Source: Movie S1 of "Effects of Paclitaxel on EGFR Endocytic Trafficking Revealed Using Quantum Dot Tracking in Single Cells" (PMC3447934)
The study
The authors label EGF receptors on living human lung carcinoma A549 cells with EGF carrying quantum dots, and follow the spots during and after uptake, with and without paclitaxel, a drug that stabilises microtubules.

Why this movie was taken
It covers the first 5 min after uptake is allowed to begin, in a cell treated with 100 nM paclitaxel for 4 h. Biotin-EGF and then streptavidin quantum dots (655 nm) were bound in the cold, and the cell was then warmed to 37°C. The single greyscale panel is a cropped region of a larger field, filmed by epifluorescence with a 60x oil objective. White spots are quantum dots, single or several together; the cell outline and nucleus are not marked. The printed clock runs from 0 to 295 sec, about 1 s per frame. There is no scale bar; the camera pixel is given as 267 nm, but whether the movie keeps that scale is unsure.

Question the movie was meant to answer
How do the labelled spots behave over the first 5 min after warming, in position, number and brightness?

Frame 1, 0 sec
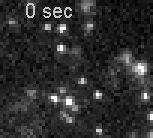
EGF receptors in this A549 cell sit in the plasma membrane, each able to bind EGF, dimerise and signal. Here the ligand is biotin-EGF carrying a streptavidin quantum dot, so a spot reports receptor-bound EGF, although a multivalent dot may also crosslink several receptors. In the cold, binding proceeds while endocytosis is largely blocked. Warming lets membrane lipids and receptors diffuse and lets clathrin-coated pits, the main route at low EGF doses, capture receptors and pinch off with dynamin. Early endosomes then fuse, and dynein carries them along microtubules toward the cell centre. Four hours of paclitaxel should have stabilised and probably bundled those microtubules, so the experiment probes whether uptake and early transport still proceed on altered tracks.

At the start of warming, the labelled receptors are probably still mostly at the surface: some 15 to 20 spots, many of them small and dim, lie scattered with no single collecting point, and sizeable areas, such as the close-up, hold almost none. Their unequal brightness suggests that some are single dots and others small groups; the broad, bright patch at one side may be a cluster. Fainter, blurred patches are probably receptors on membrane above or below focus. One frame cannot separate surface from internalised receptors, or show which ones move.

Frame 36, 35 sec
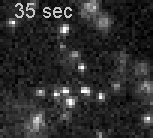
Over this first half minute at 37°C, most of the labelled receptors stay local. Several spots reappear within about 0.3 µm of where they began (if the camera scale holds), and the one beside the central group wanders about a micrometre over tens of seconds. Such slow, undirected movement fits receptors confined in the membrane, perhaps by cortical actin or coated pits, though newly formed, still tethered vesicles would look similar. No long run toward a shared point is seen, as dynein transport would produce, so paclitaxel's effect on that step is not yet tested.

Brightness changes more than position. The brightest spot in the central group falls to roughly half its light and blurs between about 17 and 21 s, then is bright and compact again by 23 s, so one dot of a group probably blinked while focus also shifted; no receptor need have been lost. The broad patch I called a possible cluster separated into neighbouring spots, so it was at least partly defocused; those spots are now dim and blurred, probably because membrane or focus shifted. Spot counts in single frames therefore cannot yet measure uptake or fusion.

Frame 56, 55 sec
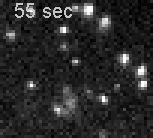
The labelled receptors now fall into two groups, mostly confined but with a few more mobile. The pair above the central group stays within about a pixel while its lower member brightens and dims, as expected for receptors held in the membrane, perhaps in coated pits. The lowest bright spot beside the central group first jitters, then shifts about six pixels toward it after 48 s, or roughly 1.7 µm at 267 nm per pixel. That could be a vesicle on a microtubule, but receptor diffusion covers this distance too, and one short run cannot separate them. Another spot, at the far edge, appears four to five pixels away after 52 s, unless one dot blinked off as another appeared.

The central receptors blur while the outlying blurred ones sharpen almost in place, supporting a change in focus or membrane height. Spots lost from the central group are therefore not evidence of uptake, nor is its merged haze evidence of fusion.

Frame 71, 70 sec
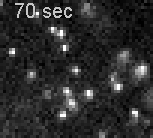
The mobile receptors now show what kind of motion they make: irregular, with sharp changes of direction. The spot at the far edge, if it is one dot throughout, jumps about 1.4 µm between 59 and 60 s (if the camera scale holds), turns through well over a right angle and shifts about 1.3 µm toward the edge by 62 s, then makes smaller steps. Such turns fit an EGF-bound receptor diffusing freely in the membrane, although steps this long are rare for one: quantum-dot-labelled receptors on HeLa cells had a fast diffusion coefficient near 0.11 µm²/s, or about 0.7 µm in a second [PMC3857351]. A vesicle changing tracks could also do it. Its neighbour creeps about a micrometre in a wavering path, and the spot above the central group wanders without settling.

Other receptors remain confined: the lower member of the upper pair stays within about 0.3 µm, while a newcomer closes on its partner but remains resolved. The central haze sharpens back into separate spots, which supports defocus rather than fusion. A spot beside them brightens in place at 70 s; an added mobile dot, recovered emission or better focus could explain that. No shared inward movement is visible yet.

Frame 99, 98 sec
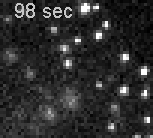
A receptor that had been confined since warming began now leaves. The upper member of the upper pair, held almost in place for 70 s, slips sideways at 70–71 s and is gone by 72 s, when a spot appears about 1.3 µm away. If that spot next reached the far edge by 74 s, where a second spot lies beside the resident one at 75 s, it covered nearly 5 µm in about 3 s, too far for ordinary membrane diffusion. A vesicle released from a pit and carried along a microtubule could do this, but similar neighbours make the identity uncertain.

Other labelled receptors meet without proof of joining. Between about 79 and 89 s, a mobile spot closes on a steady neighbour on the side away from the central group and the two look like one; by 93 s this is a small cluster, and by 98 s a compact spot no clearly brighter than before. Chance overlap, a shared pit or vesicle fusion would all look like this.

The wanderer above the central group shifts about a micrometre by 75 s, then holds almost in place, as if captured. The lowest central spot drifts back away from its group, weakening the case for directed inward transport. Receptors on one side blur while those opposite sharpen in place, so focus or membrane tilt probably explains the fading.

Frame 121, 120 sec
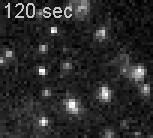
Labelled receptors are now meeting and parting within seconds, so close contact is not by itself fusion. On the side away from the central group, one bright spot shifts about 1.4 µm between 98 and 105 s (if the camera scale holds), then probably joins dimmer neighbours. They form a double spot at 113 s, three resolved spots at 116 s, and a single broad blob at 120 s, probably overlap plus blur. Receptors mixing in the membrane fit this better than vesicle fusion, though brief tethering of vesicles is possible.

A faster event comes between 108 and 110 s. The upper central spot, nearly still until then, moves about 0.9 µm by 109 s and about 1.9 µm more by 110 s, then stays nearby to 120 s. Motor transport along a surviving microtubule could do this. However, the lower member of the old upper pair, fixed since warming began, disappears at the same moment, so either spot may be the one that moved. Its sudden loss after 109 s in place suggests reversible confinement, or uptake and departure, rather than a dot stuck to the glass.

The lower central spot vanishes and returns in place, probably by blinking. By 120 s spots on one side blur as hazes opposite sharpen, so focus or membrane height has shifted again and fading still does not measure uptake.

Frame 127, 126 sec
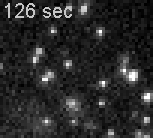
One labelled cluster now gives clear evidence of motor-like transport. The broad blob at 120 s separates into three spots by 122 s, which supports overlap rather than vesicle fusion. Two then stay near their places, while the large bright one holds until 123 s, vacates its position and appears 1.2 µm away at 124 s, 2 µm further at 125 s and, dimmer, 1.5 µm further still at 126 s, below the central group. That is about 4.7 µm in 3 s along one gently curving path, near 1.6 µm/s if the camera scale holds. A vesicle carrying several dots along a paclitaxel-stabilised microtubule moves like this. Membrane diffusion does not: labelled EGF receptors elsewhere cover about 0.7 µm in a second, without a preferred direction [PMC3857351]. This spot was therefore probably already internalised. Mistaken identity is still possible because it dims on the way, and the unmarked nucleus leaves inward or outward undecided.

On the opposite side, two neighbouring receptors close up by 123 s, separate at 124 s and nearly touch again at 126 s, probably local diffusion or loose tethering. No inward movement is shared.

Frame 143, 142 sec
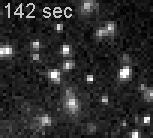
The transported cluster keeps going, which confirms directed movement in this paclitaxel-treated cell. The dim spot at 126 s is bright again at 127 s, runs on past the central group to 129 s, and stops near the left edge, where it stays until about 132 s. From its start at 123 s it moved about 8.5 µm in 6 s, always forward, at roughly 1.6 µm/s if the camera scale holds. Kinesin or dynein on a stabilised microtubule explains this; receptor diffusion cannot. So at least one labelled carrier has probably been internalised and can use its tracks, although most other spots stay local.

A lasting join may also begin here. On the side away from the central group, the large bright spot shifts about a micrometre, meets a dimmer neighbour at 127 s and becomes one spot by about 129–131 s; it blurs, then resharpens as one compact spot at 142 s. Capture in a shared coated pit, crosslinking or endosome fusion fits. Another touching pair, opposite, looks like one spot from about 128 s, with a slight tail at 142 s.

Other contacts fail: a signal that brightens by 131 s beside a steady spot overlaps it around 136–138 s, yet lies more than a micrometre away at 142 s, as diffusing receptors would.

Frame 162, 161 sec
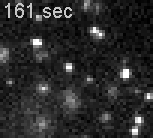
Labelled EGF receptors are still mobile enough to find partners more than two and a half minutes into warming. The upper central spot, if one dot throughout, shifts back and forth by about three pixels until 152 s, jumps about six by 155 s (1.6 µm at 267 nm per pixel) to lie beside a steadier spot, and joins it by 158 s. The joined spot looks larger and brighter than either alone, so both dots probably still emit, but it is slightly elongated at 161 s. Crosslinking or capture in one coated pit fits this, as does early vesicle fusion; the earlier reversals favour diffusion over steady motor transport.

The lowest central spot drifts about five pixels by 152 s, then stays within about two, as if confined. Its middle neighbour disappears from 152 to 158 s and returns almost in place, probably by blinking. Across the field, another pair merges at 158 s but is double again, and rotated, at 161 s. No common inward movement appears.

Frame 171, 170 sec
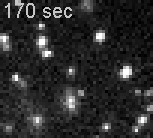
Some labelled EGF receptors are now staying in contact for several seconds, while others still meet and part. One touching pair, double at 161 s, joins by 162 s and stays joined to 170 s, with its outline varying between compact and slightly elongated. Crosslinking or a shared coated pit fits this; vesicle fusion is possible but unproven. Elsewhere, a blurred receptor sharpens below a bright one, comes within about three pixels by 166 s, yet remains resolved. The pair nearest the lower corner merges at 162 s, shows three spots by 164–166 s and returns to two, as passing neighbours would.

A fading patch below the left-hand spots, if one object, drifts about seven pixels mostly one way by 168 s (2 µm, roughly 0.3 µm/s), then stops. A vesicle on a microtubule could do this, but so could membrane diffusion.

A wandering spot beside the central haze disappears at 166 s and returns nearby at 167 s, probably by blinking. That haze sharpens almost in place, again pointing to focus or membrane height.

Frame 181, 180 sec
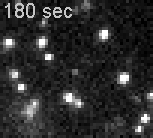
At three minutes of warming, labelled EGF receptors divide into contacts that come apart and a few that hold. Three joined spots persist: the large one on the side away from the central group since about 129 s, the upper left one since 156 s, and the one above the large spot since 162 s. The upper left one carries about the summed light of the two that met. Shared coated pits, crosslinking or early endosome fusion could hold them. The contact at 162 s shows a faint tail at 172, 175 and 178 s, so its dots may not always share one point, but no separate partner leaves. Spots overall are now roughly 1.4 times as bright as in the first half minute while background stays the same, as expected if labelled receptors are being gathered together.

Other contacts fail. The spot near the left edge and its dim neighbour look like one at 172–173 s, begin to separate by 175 s and lie about 1.3 µm apart at 180 s; vesicles that had fused would rarely come apart like this. The pair above does the opposite, turning while double and looking single at 180 s. The long central haze sharpens into two bright spots by 178–180 s, so it had been defocused receptors. Transport is not evident here.

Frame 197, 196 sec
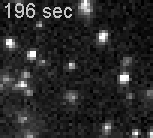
One labelled spot now leaves its group in a short, directed run. The touching pair between the left-hand spots and the lower corner stretches into a short bar at 185 s, which separates into three by 186 s. One member heads away toward the left-hand spots, advancing at each second to 189 s and covering about 3.6 µm, near 0.9 µm/s if the camera scale holds. It ends among the receptors that crowd there by 191 s. A vesicle on a microtubule fits this steady advance better than membrane diffusion, though the many similar spots leave some doubt about identity. The others behave differently: one swings about 1.4 µm out by 188 s and is back in contact by 191 s, as a diffusing or tethered receptor would.

The crowding near the left edge is transient, with separate spots visible again by 196 s. The lower-corner pair rotates and widens between 188 and 196 s, weakening my suggestion of a tether.

The joined bright spots on the opposite side stay single and almost in place. Of the upper-left pair, the lower member dims where it was, while the upper one, the spot that joined at 156 s, hops about 1.6 µm between 194 and 195 s and stays single.

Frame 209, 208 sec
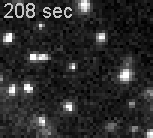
Most labelled EGF receptors still jostle locally, but close neighbours are drawing together in two places. Near the left edge, the bright receptor that hopped earlier and its dimmer partner stay resolved, about 1 to 1.6 µm apart, while the partner brightens. By 208 s they lie side by side, almost touching. Shared confinement or a loose tether could keep them close; chance is also possible.

Below them, a crowded group resolves into three spots by 202 s. One stays separate, while the upper one blurs toward its neighbour by 206 s and a single compact spot remains by 208 s. Crosslinking, capture in one coated pit or vesicle fusion is possible, but blinking or defocus could hide a partner.

The spot left blurred at 196 s sharpens by 208 s, nearly a micrometre away, so defocus explains its haze but not its missing partner. The large joined spot opposite stays single and within about half a micrometre. The joined spot above it loses about 70% of its light for one second at 202 s and returns in place without spreading. That is blinking; it suggests that only one or two dots give most of its light, so brightness alone does not count receptors. No shared inward movement appears.

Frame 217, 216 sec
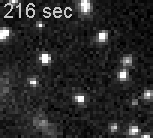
Labelled EGF receptors are still combining locally, and one contact has now closed. The pair that lay side by side near the left edge draws together at 209 s, forms one elongated spot by 211 s and stays joined, its long axis changing until it is compact and bright at 216 s. Crosslinking or a shared coated pit could hold the dots together; vesicle fusion is possible, but five seconds of contact cannot show it, as earlier pairs came apart.

The lower central receptor drifts about 4.5 pixels (1.2 µm at 267 nm per pixel, roughly 0.15 µm/s), mostly one way after 209 s. This is slow for sustained dynein transport, and membrane diffusion covers it. The small spot above it dims by 211 s, then a faint one lies about five pixels off at 212 s before disappearing, perhaps one blinking or defocusing dot.

Receptors toward the lower left blur around 212 s while those opposite sharpen in place, so a focus or membrane-height change, not uptake, probably explains their fading.

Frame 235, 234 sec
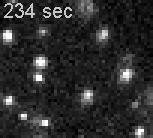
Nearly four minutes into warming, several labelled contacts have lasted, while most receptors still move without a shared direction. The spot that joined by 210 s stretches at 219–222 s but is still single at 234 s, bright and compact. The joined spots on the opposite side, single since about 129 and 162 s, also hold. Contacts of 25 to 100 s are hard to explain by chance overlap and favour crosslinking, a shared coated pit or an early endosome, although surface and internal EGF still look alike here. Fewer dim spots now lie between them, and those that remain are on average about one and a half times as bright as at the start, with the same background, so the label is probably being gathered into fewer structures.

The receptor below the left joined spot closes from about 2.4 to 1.5 µm while dimming and recovering, yet stays resolved.

The lower central receptor, if one dot throughout, shifts about 1.6 µm between 219 and 222 s, goes back over a micrometre by 225 s, then stays near one place. The reversal weakens a transport reading of its earlier drift and fits diffusion followed by confinement.

The lower-left hazes sharpen into compact spots near their places as receptors opposite blur, so focus or membrane height shifted again and new arrivals need not be invoked.

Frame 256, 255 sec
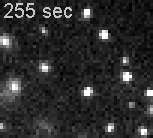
More than four minutes into warming, joined labelled receptors persist while their neighbours come and go. The spot that joined by 210 s stays single to 255 s, about 45 s in all, as do the two joined spots on the opposite side. It ends slightly displaced and about a third dimmer, so a dot may have blinked or left. Crosslinking, a shared coated pit or an early endosome would all hold dots together this long.

The receptor below it does not join. It hops about 1.4 µm toward the left edge between 234 and 235 s, reaches a place near the edge by 237 s and stays about there, with varying focus, until about 244 s. One abrupt hop between still periods could be fast diffusion between confining sites, or a brief motor step by a vesicle.

At the lower left, several receptors give one large bright spot at 237–238 s, but a compact spot and a separate haze by 248 s, so overlap is likelier than fusion there.

Toward the opposite side, hazes sharpen almost in place by 252–255 s as the lower left blurs, so newly visible spots there need not be new arrivals. The brighter receptors there stay within about half a micrometre, as if confined, and no shared inward movement appears.

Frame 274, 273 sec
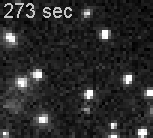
Labelled EGF receptors still diffuse and meet four and a half minutes into warming, but the joined spots stay joined. Toward the lower left, the bright receptor separates from its haze and shifts nearly a micrometre by 261 s, then stays nearby. The receptor above it is the one that joined by 210 s; it regains brightness and is still single after more than a minute. The two close from about 3.2 to 2.2 µm by 260 s, hold there, and approach to about 1.7 µm after 271 s without merging. Near the lower edge, a bright spot present by 264 s swings from beside to below its neighbour, about a micrometre away, as receptors sharing a confined membrane area might.

The former haze sharpens by 265–267 s, then blurs again while a receptor about 3 µm away sharpens and stays in focus. Such opposite changes so close together favour local membrane or vesicle height differences over a uniform focus shift alone, but do not show uptake. The upper joined receptor dims at 258 s and recovers in place, probably by blinking. A faint spot below the lower central receptor shifts a micrometre or more after 272 s, but no sustained directed run appears.

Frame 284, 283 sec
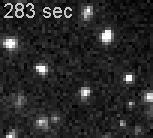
Near five minutes of warming, one dim labelled spot gives another candidate for motor transport, while most others stay local. The dim spot below the lower central receptor, if one dot throughout, first shifts almost a micrometre one way. Between 275 and 277 s it covers nearly 4 µm back along a nearly straight line, close to 2 µm/s if the camera scale holds, and by 278 s it touches a brighter spot. A vesicle on a paclitaxel-stabilised microtubule could do this, but with so few positions and so faint a signal, blinking dots could mimic it. The joined bar separates by 280 s into spots about 1.3 µm apart, arguing against vesicle fusion.

The approach I described at the lower left reverses. The lower receptor blurs, brightens again, moves outward and lies at the very edge of the crop at 282 s before it is gone at 283 s, so it left the view rather than being internalised or bleached.

The spot that joined by 210 s and the joined spots opposite are still single. Below the large one, a small faint spot that has kept almost the same place for over a minute becomes more compact by 275 s, perhaps held in a coated pit or stuck to the glass.

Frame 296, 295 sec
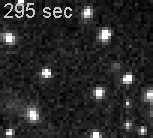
At five minutes of warming, the labelled EGF receptors lie in fewer, brighter spots than at the start, still scattered. About 15 spots remain where there were about 20, and a typical spot is some 1.6 times as bright, while the background and its noise have not changed and the total light is slightly higher. So the label has been gathered together rather than lost. Three joins are still single: two on the side away from the lower-left group, since about 129 and 162 s, and one to the left, since 210 s. Crosslinking, coated pits and fusing early endosomes could all contribute. In HeLa cells, dye-labelled EGF likewise became fewer, brighter structures within 5 min of warming, identified as fused endosomes [PMC4868738].

Not every contact is a join. At the lower left, a receptor and its dim neighbour give one bright spot by 285 s, are two again at 290–291 s, swing round each other and look single at 295 s. The receptor nearest the middle shifts about 1.9 µm mostly one way by 288 s, then returns nearly a micrometre, as in diffusion or a vesicle switching motors. A small spot disappears at 289 s and returns almost in place, probably by blinking.

No shared inward movement appears. Surface and internal EGF cannot be told apart here, and this single treated cell does not isolate paclitaxel's effect.

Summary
EGF receptors on this A549 cell bind EGF carrying quantum dots in the cold. Warming should let them diffuse, enter coated pits and be internalised, after which dynein normally carries endosomes inward along microtubules, here presumably stabilised by paclitaxel. For the first minute most labelled receptors stayed local while a few wandered with sharp turns. Two receptors held almost in place since warming then left abruptly, at 71–72 and 109–110 s.

Spots repeatedly met and parted (113–122, 172–180, 278–280 s), so contact alone is not fusion. Other contacts lasted: about 129 s, 162 s and 210 s to the end, and one from 156 s carried the summed light of the spots that met. One bright spot made a clear run of about 8.5 µm between 123 and 129 s, near 1.6 µm/s, which only motor transport readily explains, so some label was probably already inside. Shorter candidate runs came at 185–189 and 275–277 s. By the end, the spots were fewer and brighter, but no shared inward movement had developed.

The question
The movie answers this largely. For position, most spots jitter, stay confined or wander with reversals (219–225 s), a few make fast runs, and the population remains scattered at 295 s. For number, detectable spots fall from about 20 to about 15, mostly by loss of dim ones after about 150 s. For brightness, spots blink and change focus from second to second, but a typical spot becomes about 1.6 times as bright. The background and noise stay constant and the total light does not fall, so display scaling does not explain this; gathering of label into shared structures does, although spots crossing the crop edge contribute. The movie cannot separate surface from internalised receptors. In the study's hour-long movies, spots in an untreated cell draw in around the nucleus within about 20 min, while those in a paclitaxel-treated cell stay mostly peripheral; single cells suggest, but do not prove, that paclitaxel hinders that later step.

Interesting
First, the label consolidates within minutes without travelling inward. Joining and central transport may therefore be separable, with paclitaxel sparing the first. I am fairly sure of the consolidation, not of its mechanism: multivalent dots may crosslink receptors, pits may collect them, or endosomes may fuse. Monovalent dots, or two colours of dot with an acid wash, would separate these.

Second, a long fast run occurs in a cell treated with paclitaxel for 4 h (123–129 s). Motors can still work on stabilised tracks; confidence is good for the run if the pixel scale holds, but its direction relative to the nucleus is unknown. Labelled microtubules, with dynein or kinesin inhibition, would show which motor acts.

Third, two receptors stayed almost in place for 70 and 109 s and then left within a second or two. A dot stuck to glass would not usually do this; release from a cortical cage, or departure of a newly pinched-off vesicle, is possible. My confidence is moderate, and low for the cause. Imaging labelled clathrin and dynamin beside the dots would test it.

